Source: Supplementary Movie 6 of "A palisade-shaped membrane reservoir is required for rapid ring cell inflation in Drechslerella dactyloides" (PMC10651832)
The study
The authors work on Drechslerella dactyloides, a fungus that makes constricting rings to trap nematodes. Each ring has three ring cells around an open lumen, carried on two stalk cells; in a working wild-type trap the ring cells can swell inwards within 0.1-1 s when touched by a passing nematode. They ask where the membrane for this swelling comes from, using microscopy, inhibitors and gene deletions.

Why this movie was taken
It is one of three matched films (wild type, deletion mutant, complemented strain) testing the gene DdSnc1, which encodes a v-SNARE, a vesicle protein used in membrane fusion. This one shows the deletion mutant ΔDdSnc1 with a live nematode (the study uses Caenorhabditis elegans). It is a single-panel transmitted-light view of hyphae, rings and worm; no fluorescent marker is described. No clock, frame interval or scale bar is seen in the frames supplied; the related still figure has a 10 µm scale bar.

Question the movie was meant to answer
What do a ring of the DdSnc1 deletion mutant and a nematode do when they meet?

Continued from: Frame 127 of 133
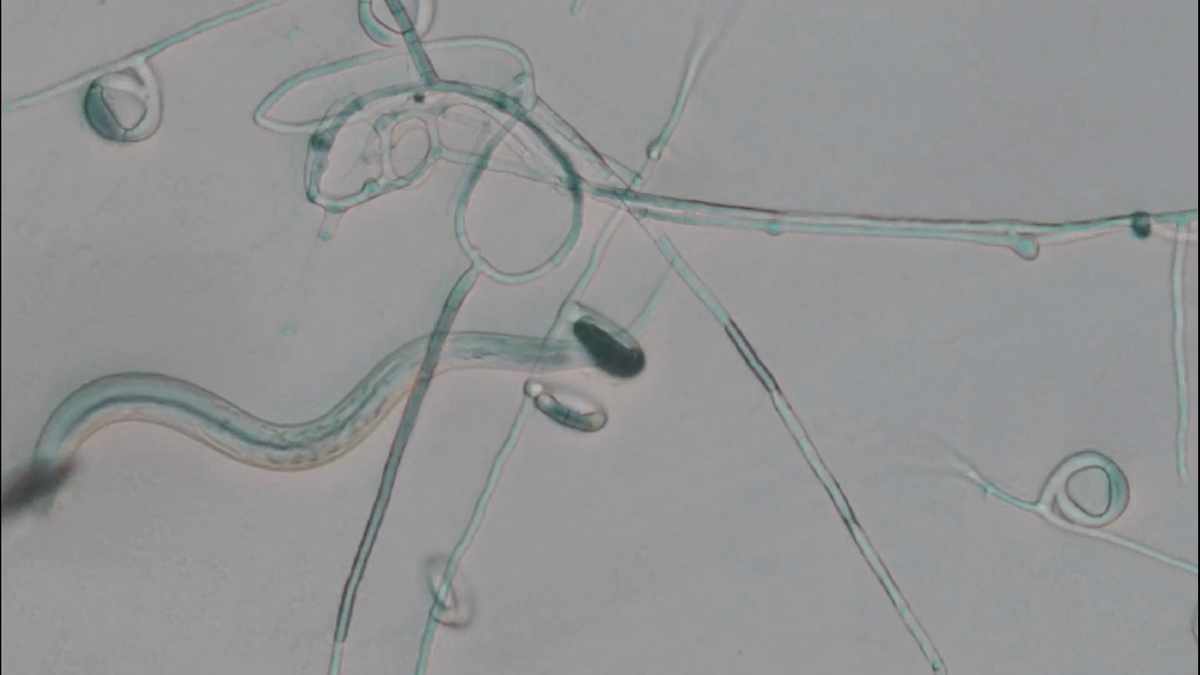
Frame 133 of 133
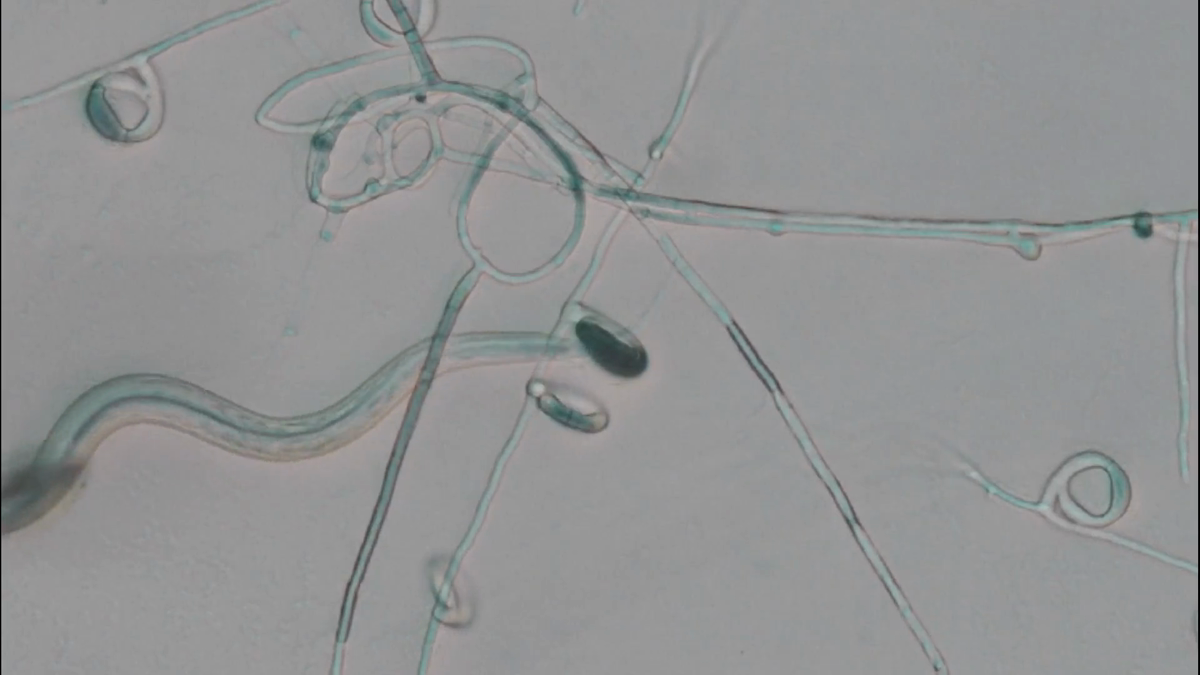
The nematode has all but left the upper ring, so this encounter ends without capture by the DdSnc1 mutant. Its head passes the dark, unfocused object without being stopped and reaches the edge of the field. The tail spike behind the ring has almost vanished, and the body just ahead of the ring has narrowed. The rear is still following the bends set by the head, although the final exit is not shown.

The ring has sprung back to nearly the shape and width it had when empty, and the open rings nearby keep their lumens. Whatever the worm did to it was elastic and reversible. In the wild-type film the cells of a similarly viewed ring swell abruptly into rounded bulges that stay, so full inflation would have been seen here.

The mutant therefore builds rings, but this one let nearly a whole worm slide through. That fits the idea that DdSnc1 helps fuse vesicles to supply plasma membrane for rapid expansion. Still, this is one encounter, ring age is unknown, and no membrane or trigger signal is visible. In the wild-type and complemented films the ring does catch the worm; separating failed triggering from failed expansion needs other assays.

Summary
*D. dactyloides* catches nematodes by rapidly inflating three ring cells around a worm that touches their inner face. Swelling this fast needs water entry and extra plasma membrane, and the v-SNARE DdSnc1 could help fuse vesicles to supply it. The ΔDdSnc1 mutant still builds rings, with lumens open in the face-on ones (frame 1). By frame 26 the nematode's head had reached and apparently entered the upper edge-on ring on the central hypha. It slid through with brief stalls: wider body spanned the ring by frame 42, about half the worm was through by frame 94, and only a slim rear remained behind it at frame 115. By frame 133 the tail was nearly out and the head had reached the edge of the field. The ring's dark wall narrowed by about a third as the body entered and slowly returned almost to its starting width as the tail left, as a flexible trap would if pushed aside. No inflation or lasting waist appeared. With no clock, these times are frame numbers only.

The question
In this encounter, the mutant ring does not capture the nematode, which crawls almost completely through. The matched films make the contrast: the wild-type and complemented rings swell abruptly into rounded cells and hold the worm. They do so only after about 110 and 105 frames of contact, similar to the roughly 108 frames here, so contact time alone would not be decisive. The stronger point is that nearly a whole body, including its widest part, passed unharmed. The edge-on view could hide slight swelling, but full inflation is plain in the similarly viewed wild-type ring. Whether the worm is inside the lumen is not proved by this view, though the ring's response to it and the authors' legend, which describes entry and escape, support it. The mechanism is answered only partly. Poor membrane supply, failed triggering and an immature ring would look alike: the authors' immature-ring film also ends in escape, and new rings need hours to mature [PMC9769606]. Heating, used on another SNARE mutant of this fungus, ΔDdVam7, whose rings also failed to inflate [PMC9769606], would test whether inflation can be forced without a worm.

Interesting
First, the upper ring's wall narrows on entry (lowest around frames 46-59) with its length unchanged, then recovers by frame 133, and the lower ring also tilts and recovers. The trap may flex elastically, perhaps changing how firmly a worm presses on the ring cells. I am fairly sure of the shape change; tilt is the likely cause and its role is a guess. Side-view imaging and calibrated micro-needle pushes could test it.

Second, the worm shows no sustained reversal; the head tip falls back only during side swings, although touch often makes *C. elegans* back away. A snug ring may not provoke withdrawal, or forward drive may override it. Confidence is low from one animal; compare touch-insensitive and wild-type worms.

Third, wild-type and complemented rings also stayed open for a long time with a worm inside before swelling. Swelling is fast once it starts, but what sets the wait is unclear: repeated rubbing, a pressure threshold or ring age. Confidence is moderate, because the films carry no clock. Timed needle strokes inside single rings could separate these.

